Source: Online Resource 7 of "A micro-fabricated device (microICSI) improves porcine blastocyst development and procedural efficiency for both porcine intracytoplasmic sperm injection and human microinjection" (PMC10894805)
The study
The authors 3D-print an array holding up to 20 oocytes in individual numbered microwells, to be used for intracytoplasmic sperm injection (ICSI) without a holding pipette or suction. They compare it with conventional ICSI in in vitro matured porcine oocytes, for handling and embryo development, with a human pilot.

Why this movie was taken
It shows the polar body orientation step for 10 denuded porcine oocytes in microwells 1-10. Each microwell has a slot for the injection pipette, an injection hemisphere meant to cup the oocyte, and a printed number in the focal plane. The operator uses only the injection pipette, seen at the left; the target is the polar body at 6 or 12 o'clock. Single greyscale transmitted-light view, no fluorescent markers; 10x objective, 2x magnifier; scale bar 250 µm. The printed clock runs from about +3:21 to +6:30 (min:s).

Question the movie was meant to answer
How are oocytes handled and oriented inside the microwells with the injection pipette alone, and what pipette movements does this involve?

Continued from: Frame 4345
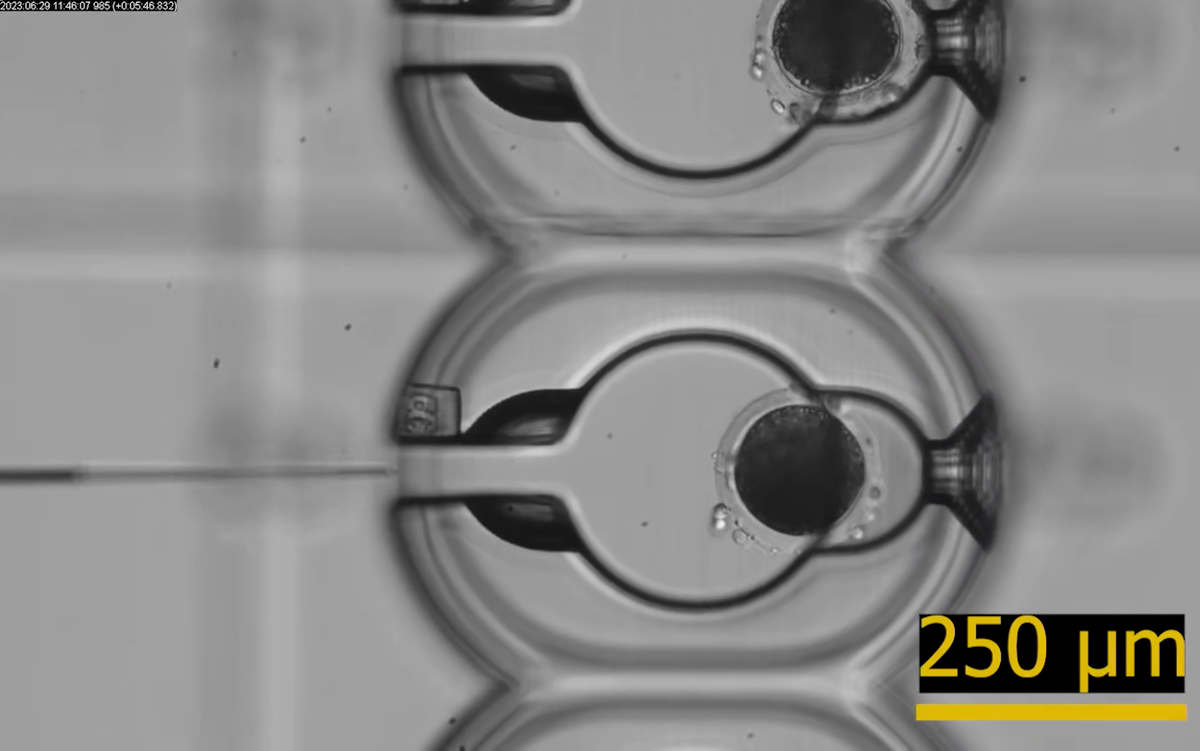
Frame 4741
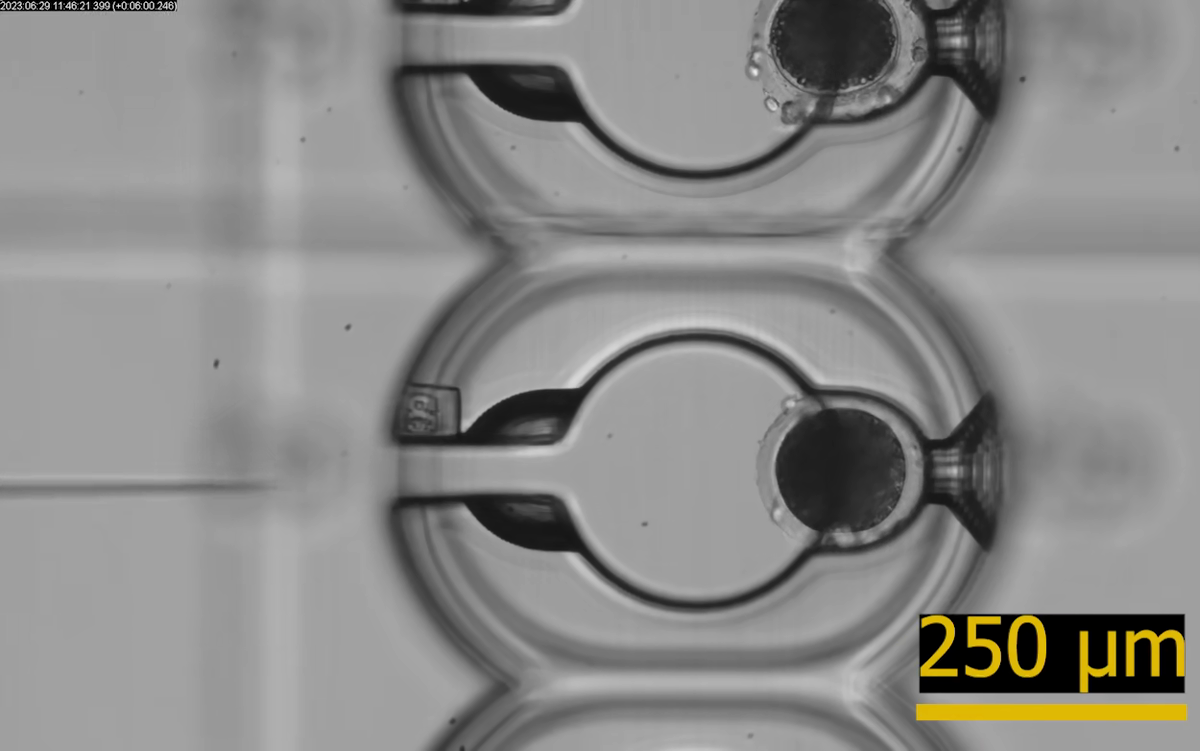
Oocyte 8 is both turned and seated, ending about 38 µm deeper, close against the hemisphere wall. The first push, near its centre at about 5:49, advances it some 10 µm, but it recoils about as far once the pipette backs off. Until it is fully cupped, the cell springs or drifts back, perhaps from compressed cumulus remnants.

The slot-side cumulus clump then climbs from about 8 to 9 o'clock by 5:53 and becomes a defocused smudge over the zona, suggesting some out-of-plane turning. By 5:55 that turn brings a granular body into view at about 3 o'clock, sitting in a notch in the ooplasm margin. Further pushes, the later ones up to about 27 µm above centre, roll the cell clockwise: the body passes 4 o'clock by 5:57 and 5 by 5:58, and reaches 6 by 5:59, while the smudge rises toward 10:30 and beyond. The matched movement on both sides gives an in-plane roll of about 90°.

Because the body indents the ooplasm, it probably lies inside the zona. It is therefore a likely polar body, brought to its target, although cumulus cells nearby and the soft focus leave some doubt. The ooplasm is otherwise round, and oocyte 7 shifts by only a few micrometres. The pipette has left the well.

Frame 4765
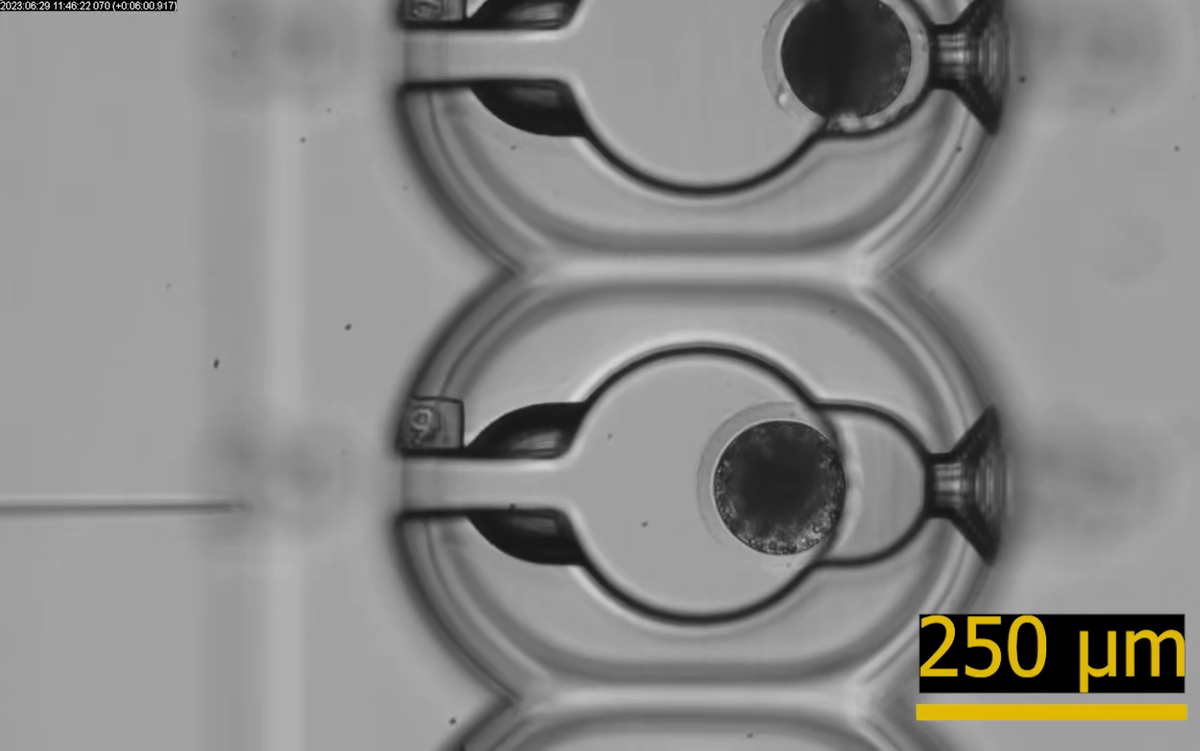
Oocyte 8 keeps its seat and orientation while the stage carries it about 380 µm in under a second: the lone cumulus cell stays near 8 o'clock and the granular body indenting the ooplasm stays near 6. This seat, just pressed deep against the cup wall, shows no sign of the recoil seen after its first shallow push. The probable polar body therefore remains at its target.

Oocyte 9 arrives unseated, its cup-side zona about 60 µm short of the far wall, and does not shift in the chamber during travel. Its slot-facing zona looks almost bare, so the pipette should meet glycoprotein shell rather than cushioning cumulus, and a polar body should be easier to find. None is distinct yet; faint bumps on the cup side may be cumulus cells. The ooplasm is round, with a dark centre and coarse droplets along its lower margin. These are probably lipid, perhaps unevenly distributed, although focal depth affects their visibility.

The pipette waits outside the slot about 17 µm below the oocyte's centre, where a straight push would favour a counterclockwise roll.

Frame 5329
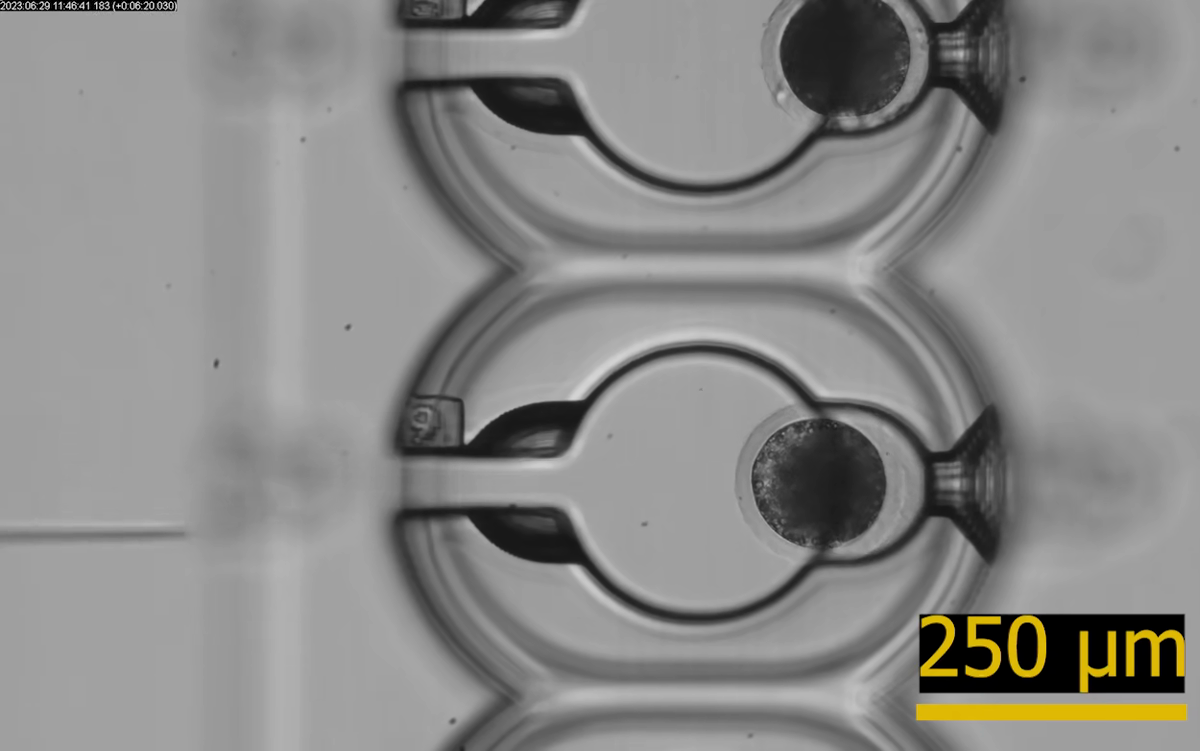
Oocyte 9 slides back each time the pipette withdraws, so a push alone does not seat it. A near-central push carries it about 35 µm toward the hemisphere by 6:04; it recoils, is pushed deeper by 6:06, and has lost nearly 30 µm by 6:10. Contact about 27 µm above centre drives it some 45 µm deeper by 6:13, and it slips back again. A third high push re-seats it at about 6:16 and the tip holds it there. After release it loses about 20 µm, leaving a gap to the cup wall.

The cell also rolls both ways. Its coarse, probably lipid-rich margin, first lowermost, comes round to 8-11 o'clock under pushes from 6:06 to 6:13, a clockwise turn probably mixed with out-of-plane turning. While holding the cell against the wall at 6:16-6:18, the tip strokes down the zona, and a speck on it drops from about 9 to below 8 o'clock: a counterclockwise roll of 30-40°, shared by the ooplasm. Part is reversed as the tip moves up again. The zona therefore grips the tip, and its bareness makes compressed cumulus a poor explanation for the recoil here; drag by the tip, fluid flow or elastic rebound are likelier.

During the stroke a small body at the ooplasm margin shows near 5 o'clock, and it ends near 6. It may be the polar body, but it is hard to tell from droplets. The ooplasm stays round, oocyte 8 holds its seat, and the pipette leaves.

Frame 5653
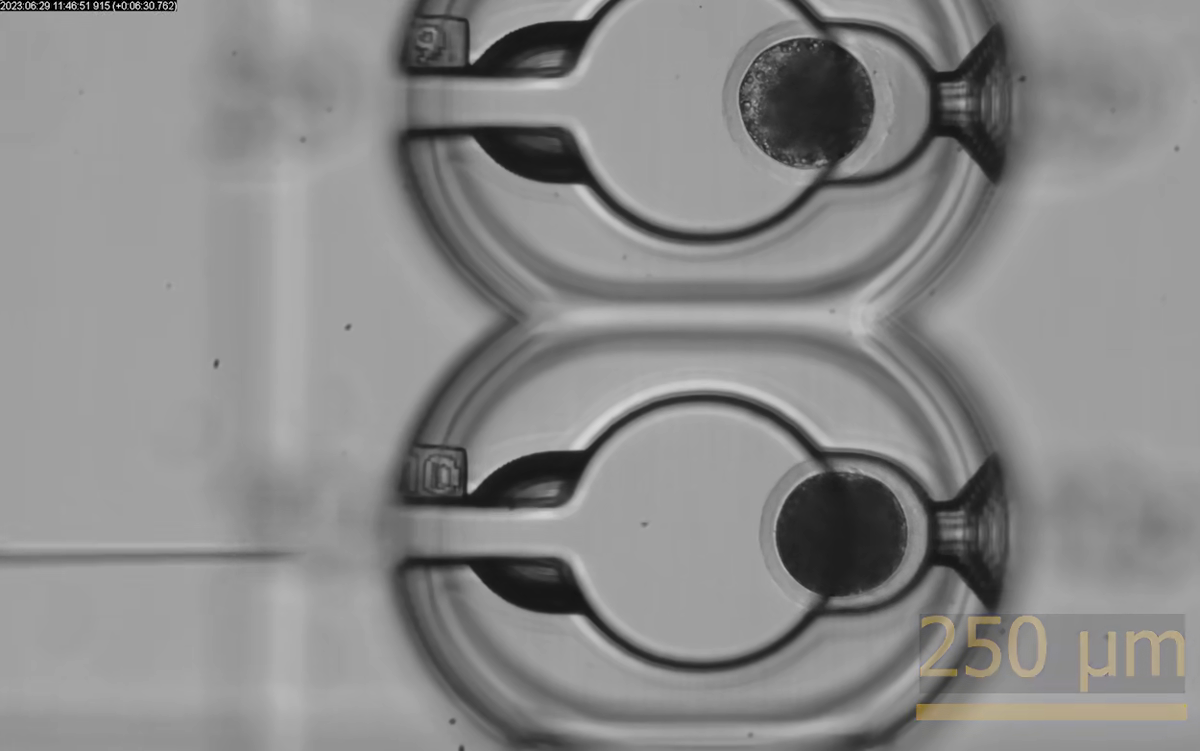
Oocyte 10 is turned out of plane, then rolled counterclockwise in the cup until a probable polar body reaches 12 o'clock, finishing the ten. It first advances about 25 µm by 6:25, while a small body on the outer zona, probably a cumulus cell, climbs from about 7 to 7:30. A push above centre then turns the cell abruptly out of plane: the coarse cup-side margin is replaced by a flattened stretch of ooplasm at about 1:30-2, with a thin granular body between it and the zona. Lying inside the zona, this is probably the first polar body.

By 6:27 the pipette presses about 13 µm below centre, moving the cell another 30 µm or so into the hemisphere and the body to about 1 o'clock. A second low push at about 6:29 brings it to just past 12, where it remains. Pushing below centre thus rolls the cell counterclockwise, mirroring the clockwise rolls from high pushes. The slot-facing ooplasm flattens under the tip each time but rounds up after withdrawal, suggesting elastic deformation without lasting damage. Recoil is under 10 µm.

Oocyte 9 slips about 10 µm slotward by 6:22, then holds. This coincides with stage travel and pipette entry, before oocyte 10 is pushed, so I was too confident that travel does not disturb cells; shallow seats may be vulnerable.

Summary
Each well holds a pig oocyte, probably at metaphase II, whose zona takes the pipette's contact and spreads load around the lipid-dark ooplasm. Pushes above the oocyte's centre roll it clockwise, pushes or strokes at or below centre can roll it counterclockwise, and pushes near the equator mainly slide it into the hemisphere, where it can still pivot. From 3:21 to 6:30 all ten oocytes are handled in turn, about 19 s each. Oocyte 1 rolls about a quarter turn and seats by 3:34; oocytes 2, 5, 6 and 8 are rolled clockwise in the cup; oocyte 4 (4:38) and oocyte 10 (6:30) turn counterclockwise. Several also turn out of plane first, although refocusing limits that reading.

In oocytes 2, 5, 6, 8 and 10 a granular body, apparently inside the zona, flattens or notches the ooplasm and travels with it to 12 o'clock (2, 5, 10) or 6 o'clock (6, 8). These are probable first polar bodies. Candidates in oocytes 1 (12) and 9 (6) are weaker, and none is identified in 3, 4 and 7.

The seat braces without fixing. Oocyte 3 slips back about 30 µm by 4:26, oocyte 4 about 10 µm, oocyte 7 recoils at once after its deepest push, and oocyte 9 recoils by 6:20, then slips again; most others hold during stage travel. Ooplasms stay nearly round apart from slight flattening under the tip in oocytes 3 and 10. No injection is shown, so viability and resistance to needle entry remain untested.

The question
The movie largely answers this. The pipette alone can turn and seat oocytes: it enters the slot, touches the zona, and alternates short off-centre pushes that roll the cell with near-equatorial pushes that seat it. It sometimes strokes the zona sideways (6:16-6:18) or works out of focus to turn the cell out of plane, then withdraws and moves on after any refocusing. Clear examples are 3:34 (roll and seat), 4:00, 5:09 and 5:24 (rotation inside the cup until the probable polar body is at 12 or 6), and 6:30 (low pushes, counterclockwise roll). Pipette height is only inferred from focus. About half the cells show a probable polar body at the target; elsewhere cumulus cells and focus obscure it, so the movie cannot give a success rate.

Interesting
1. Coarse, probably lipid-rich granules face the slot in oocytes 4 (4:12) and 9 (6:20), whereas oocyte 7 (5:44) has a more even rim. This could reflect polarised organelles, maturation differences, handling or focus. Confidence is low. Image lipid dye and DNA in z-stacks, and compare droplet position with the spindle and polar body.

2. Oocyte 9 slides back after pushes despite its almost bare zona, and a downward stroke of the tip drags its zona round. Zona catching on the tip fits both, but flow or elastic rebound could explain the recoil. The movements are clear; the cause is not. Track beads in the medium, vary withdrawal speed, and compare sharp with blunt tips.

3. The probable polar bodies look granular or thin, spread between zona and ooplasm, rather than single round spheres. Fragmentation after in vitro maturation, flattening in a narrow perivitelline space or denudation damage could cause this. Confidence is moderate. Stain DNA to confirm identity and measure the angle to the spindle, since elsewhere the polar body and spindle are not always close together (PMC12401136).

